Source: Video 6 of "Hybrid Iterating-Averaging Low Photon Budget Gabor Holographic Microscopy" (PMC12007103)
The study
The authors develop ways to compute label-free phase images from in-line holograms recorded with very little light. Two disturbances matter in such images: camera shot noise and the "twin image", an artefact of the hologram reconstruction. Three algorithms are compared: GS (iterative), GA (Gabor averaging) and IGA (a hybrid of the two).

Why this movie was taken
It is one of six showing live, unstained human spermatozoa, filmed in a microscope (20X, 0.46 NA objective) with red, green and blue laser light (635, 532 and 450 nm) recorded at once. This is the low-light set, with a 0.3 ms exposure; the other set used 4 ms at the same laser power. Each frame averages the reconstructions of the three colour holograms (GA). Grey level shows phase delay, i.e. optical thickness, not fluorescence; no grey scale is given. Single panel; 300 frames at 90 fps (about 11 ms apart), about 3.3 s; the printed clock appears to read seconds:hundredths. Scale bar 20 µm.

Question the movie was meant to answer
What can be seen of the moving sperm, their tails and the background over time with this reconstruction at low light?

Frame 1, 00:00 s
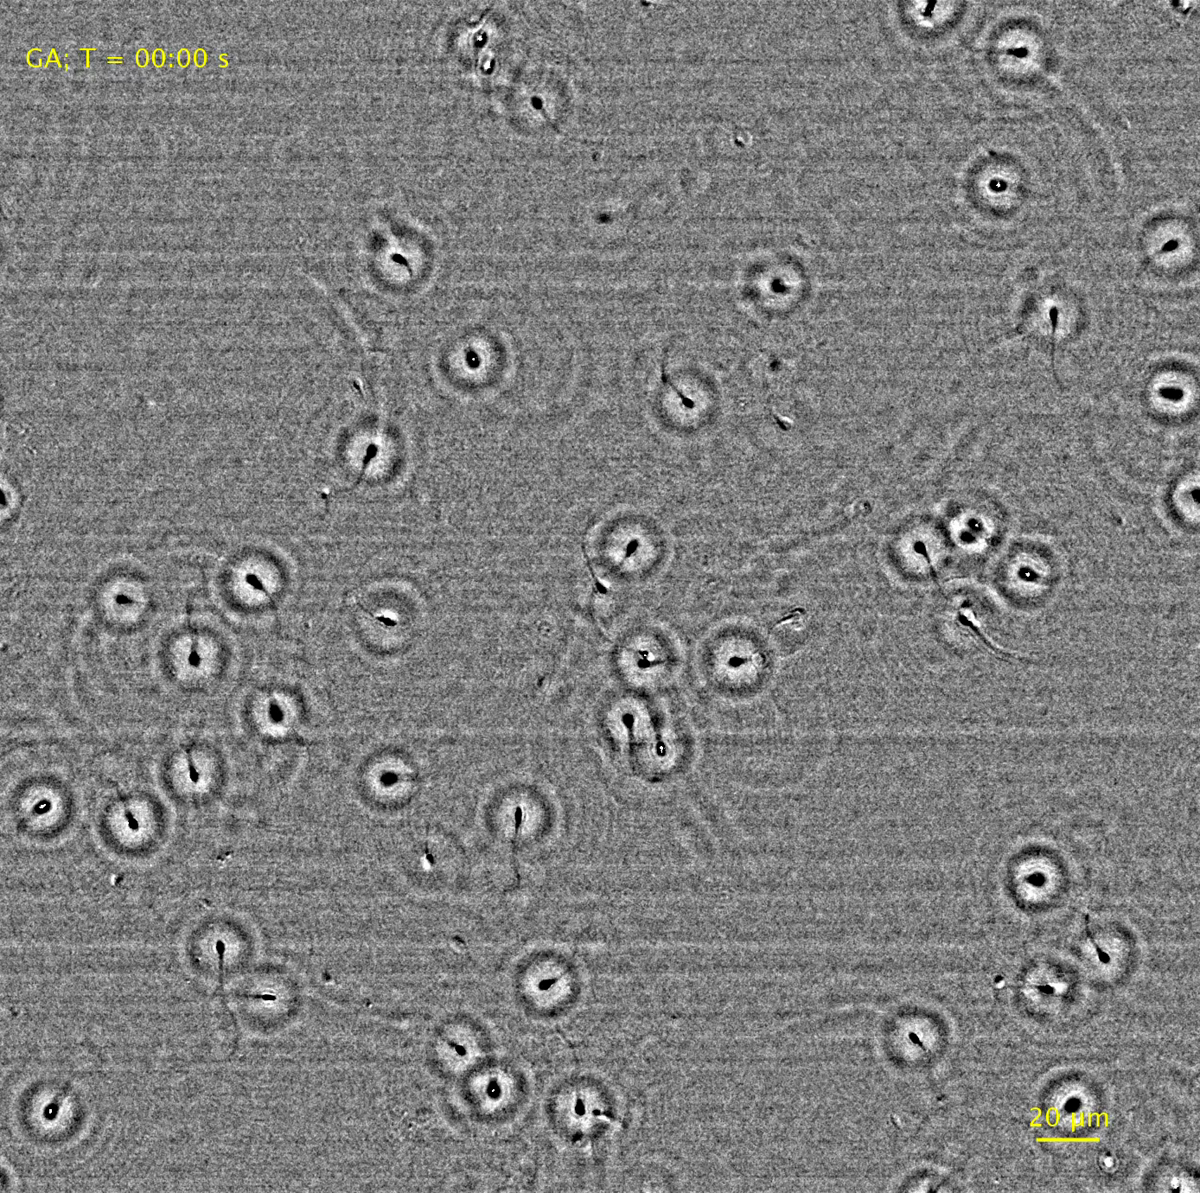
These are live, unstained human spermatozoa, each built to carry a paternal genome. The head holds DNA packed tightly by protamines under an acrosomal cap, the midpiece holds mitochondria, and the flagellum, roughly 50 µm long, drives the cell. In the flagellum, ATP-powered dyneins slide the microtubule doublets of the axoneme, and switching between opposing sides turns that sliding into travelling bends. Human sperm typically beat at around 10–20 Hz, so frames 11 ms apart should sample each beat several times.

Contrast here is optical thickness. The compact heads therefore delay light strongly, and about forty stand out as small oval or tapered bodies, scattered mostly singly with a few close pairs or groups. The flagella, under 1 µm thick for most of their length, barely rise above the shot noise. Several cells show a thin tail trailing from the head, nearly straight in some and gently curved in others, but many tails fade within a few micrometres, probably from noise or because they leave the focal plane. Broad and narrow head profiles suggest the flattened heads lie at different roll angles. The rings around heads are probably residual twin image, not cell structure.

Heads point in many directions, with no shared heading. One frame cannot tell swimming cells from immotile ones; the following frames will test that.

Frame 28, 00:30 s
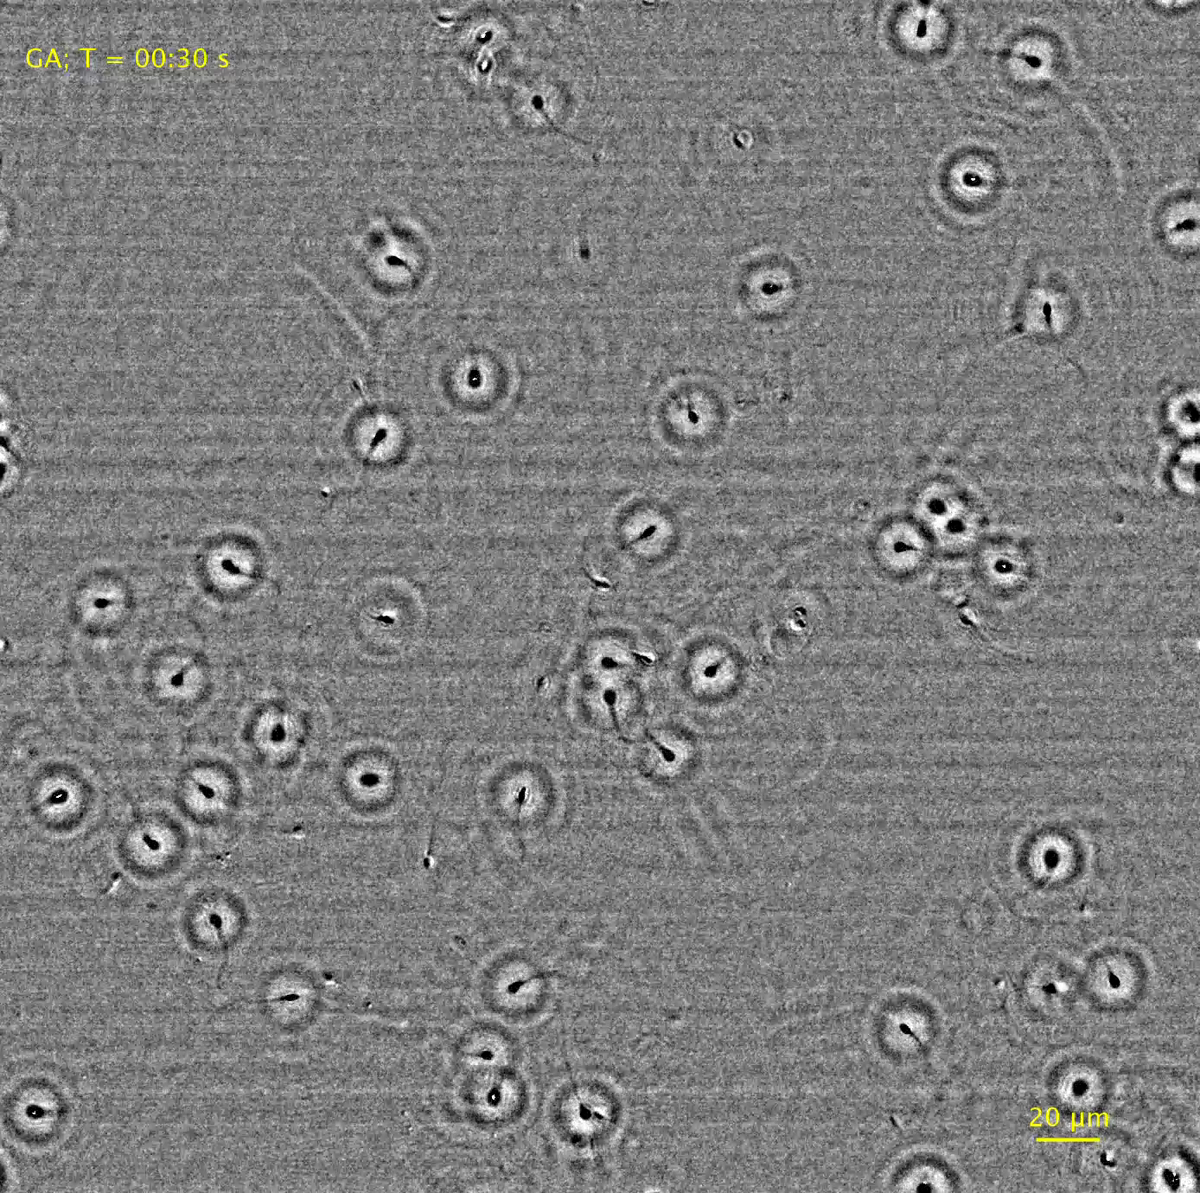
Most of these sperm are swimming. Over 0.3 s most heads that travel advance about 5–10 µm, a net speed near 17–33 µm/s, within the usual range for progressively motile human sperm. Where tails can be followed they trail behind, so the flagellum pushes its cell head-first, probably by sending bends from neck to tip. The cells still share no heading, and neighbours move in different, even opposite directions, which argues against bulk flow.

Heads swing from side to side as they advance, while trailing tails alternate between nearly straight and curved. This is the recoil expected as each bend pushes sideways on the fluid. Some heads also switch between broad and narrow profiles or briefly gain a bright centre, probably through rolling or tilting, though focus and phase artefacts could contribute.

A minority of cells barely travel. Some of these still change tail position, suggesting heads stuck to glass or debris rather than silent axonemes; others may be immotile.

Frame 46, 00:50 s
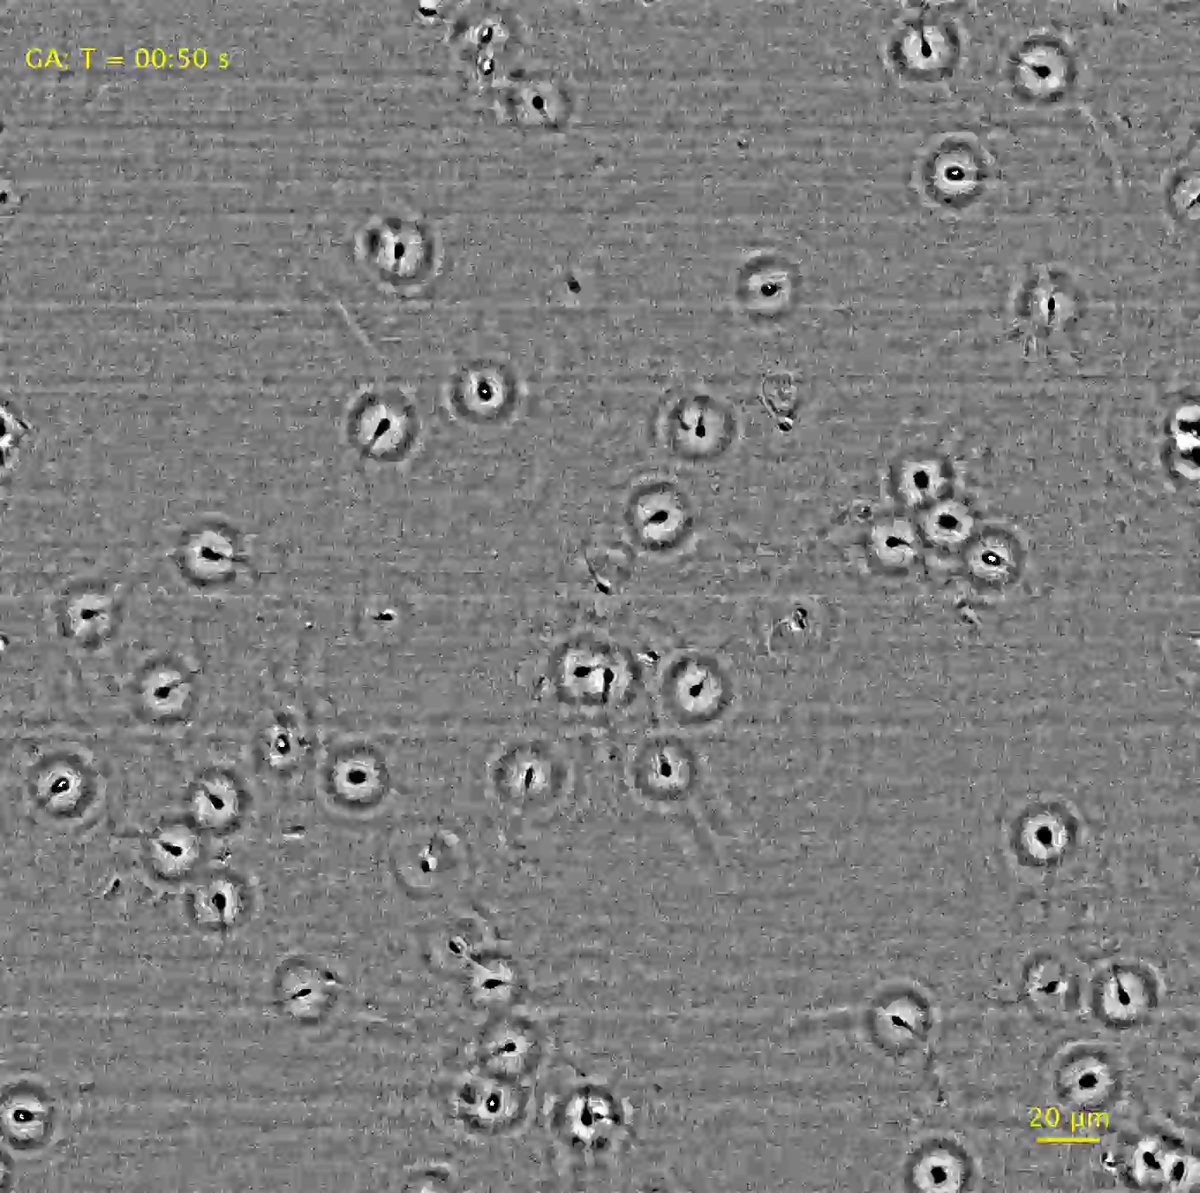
The sperm keep swimming as independent agents, and this interval shows that two of the close groupings are chance encounters. In the middle of the field, two cells about 11 µm apart converge, their heads overlap at around 0.4 s, and then they reappear side by side. They may be passing at slightly different depths; which cell went which way is uncertain. In the four-cell cluster, one head pulls about 10 µm away (roughly 50 µm/s) while its neighbours move only about 3–4 µm, so that cell at least was not bound to them. Many other swimmers cover 4–8 µm, or 20–40 µm/s.

Thrust continues to swing the heads, changing their angles within tens of milliseconds. One swimmer's head gains a bright centre for roughly 0.1 s, then darkens while the cell moves on. That reversal fits rolling or tilting through focus better than lasting damage.

Several cells hold position; one keeps its head nearly in place while its tail shifts, which still fits tethering with an active axoneme.

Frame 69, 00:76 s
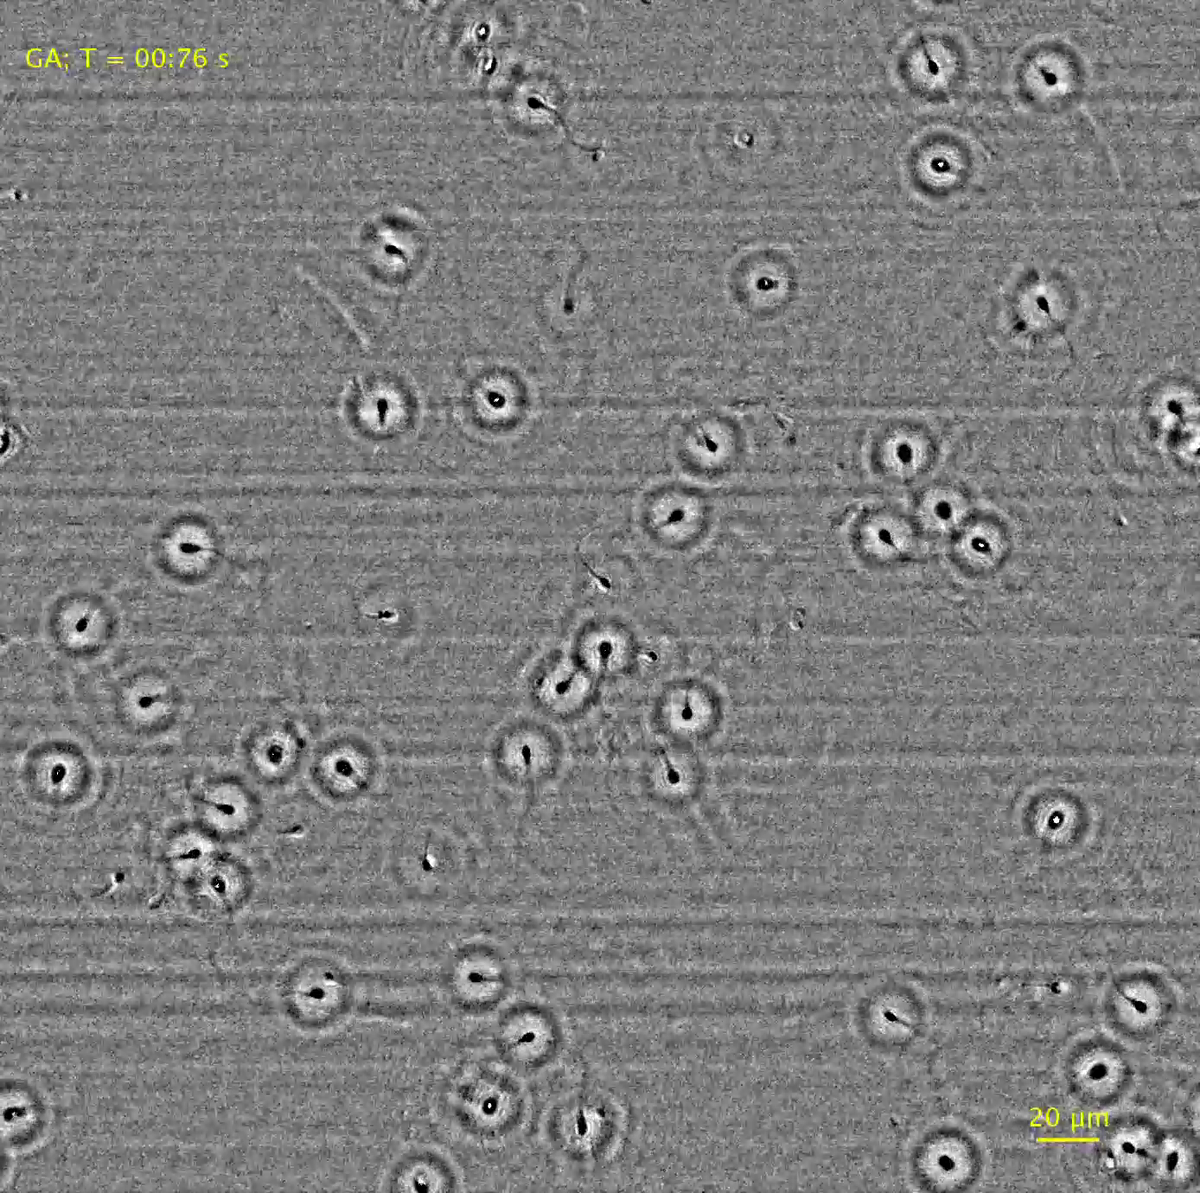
The crossing pair in the middle of the field separates, confirming that these two sperm met by chance and did not stay bound. Their heads linger within about 10 µm of each other until roughly 0.63 s, then part to about 18 µm. Hydrodynamic drag or brief contact could have slowed the separation, but slightly different courses would also suffice.

Elsewhere, flagella keep propelling cells head-first: one swimmer near the middle advances about 8 µm (30 µm/s) with its tail curving behind it. In the lower-left group, another advances about 5 µm while its head gains a bright centre for about 0.1 s, then darkens again, which again fits rolling or tilting through focus.

Some heads turn without going anywhere. One swings through several tens of degrees almost on the spot, so its flagellum probably still generates force while something holds the head.

A faint head appears near the top and another vanishes below the centre, probably as cells change depth.

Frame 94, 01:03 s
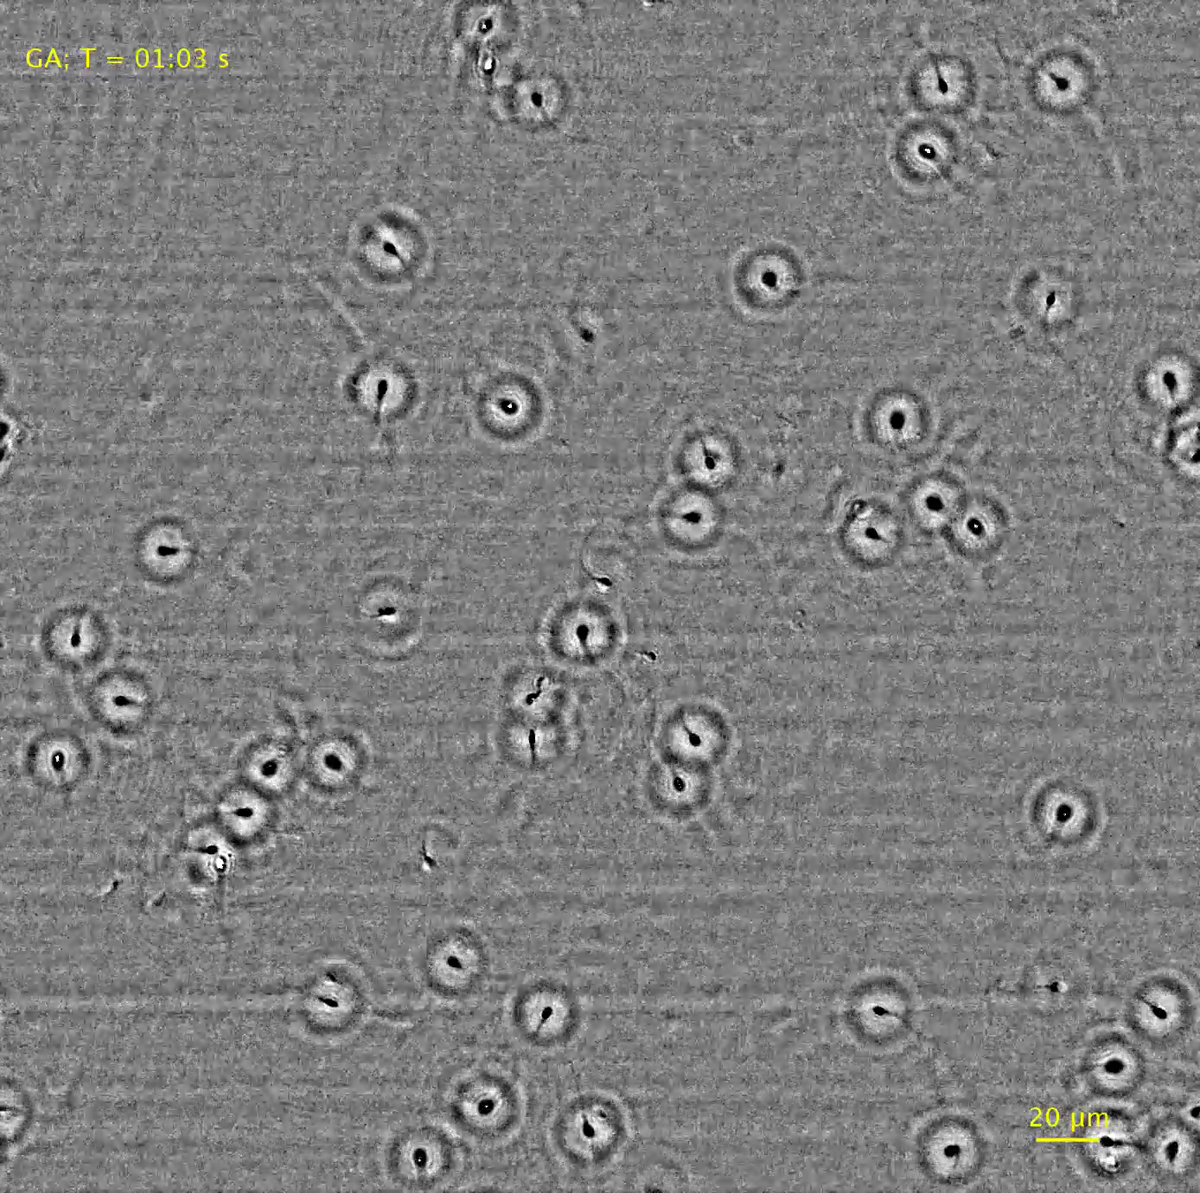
The sperm keep swimming on separate courses, so encounters form and dissolve without the cells gathering. The former crossing pair in the middle continues to part, from about 18 to 25 µm. One of them now closes on a third swimmer, their spacing falling from about 25 to 12 µm, while that third cell's head rocks from side to side ahead of its trailing tail. In the lower-left group, two heads converge from about 13 to 5 µm and overlap, perhaps at different depths; contact cannot be judged. Two cells near the bottom diverge at about 33–37 µm/s, again arguing against bulk flow.

Two faint cells near the middle give the clearest case yet for tethering: their heads stay put while their tails go from nearly straight to strongly curved. Their axonemes therefore probably still bend, with the thrust wasted against an anchor. These and other stationary heads look small, half dark and half bright, and often lack the broad rings around most swimmers. If a static background was subtracted, it would cancel the steady part of any cell that does not move, so this look need not place them at another depth.

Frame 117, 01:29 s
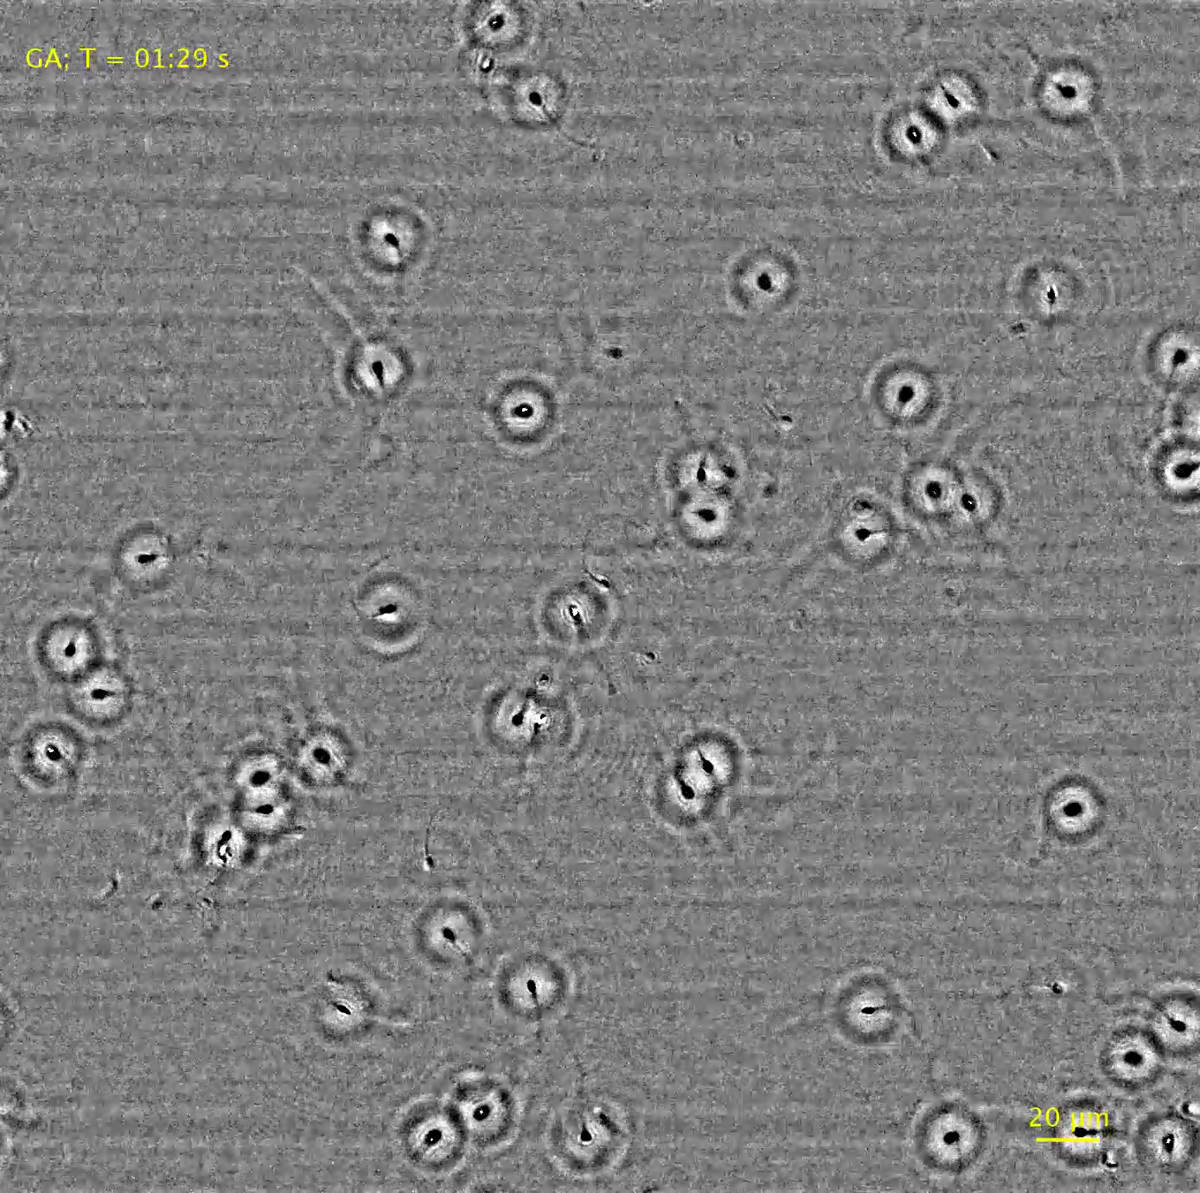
The sperm keep meeting and passing under their own thrust, with no sign of binding. Just left of centre, two swimmers approach nearly head-on from about 12 µm and draw level about 6–7 µm apart, while the stationary particle or head that one had overlapped stays behind. To their right, another pair closes from about 15 to 11 µm, mostly because one advances at about 36 µm/s.

One swimmer below centre advances about 9 µm. Its head brightens near 1:16 and is dark again by 1:20, so the change is brief and reversible, which fits rolling or tilting better than damage. Its ring weakens at the same time.

The lower tethered cell's tail repeatedly alternates between strongly curved and straighter around a fixed head, strengthening the case for an active axoneme; these samples are too sparse for a beat frequency.

A ringless head above centre travels about 10 µm, so a missing ring does not by itself mark an anchored cell.

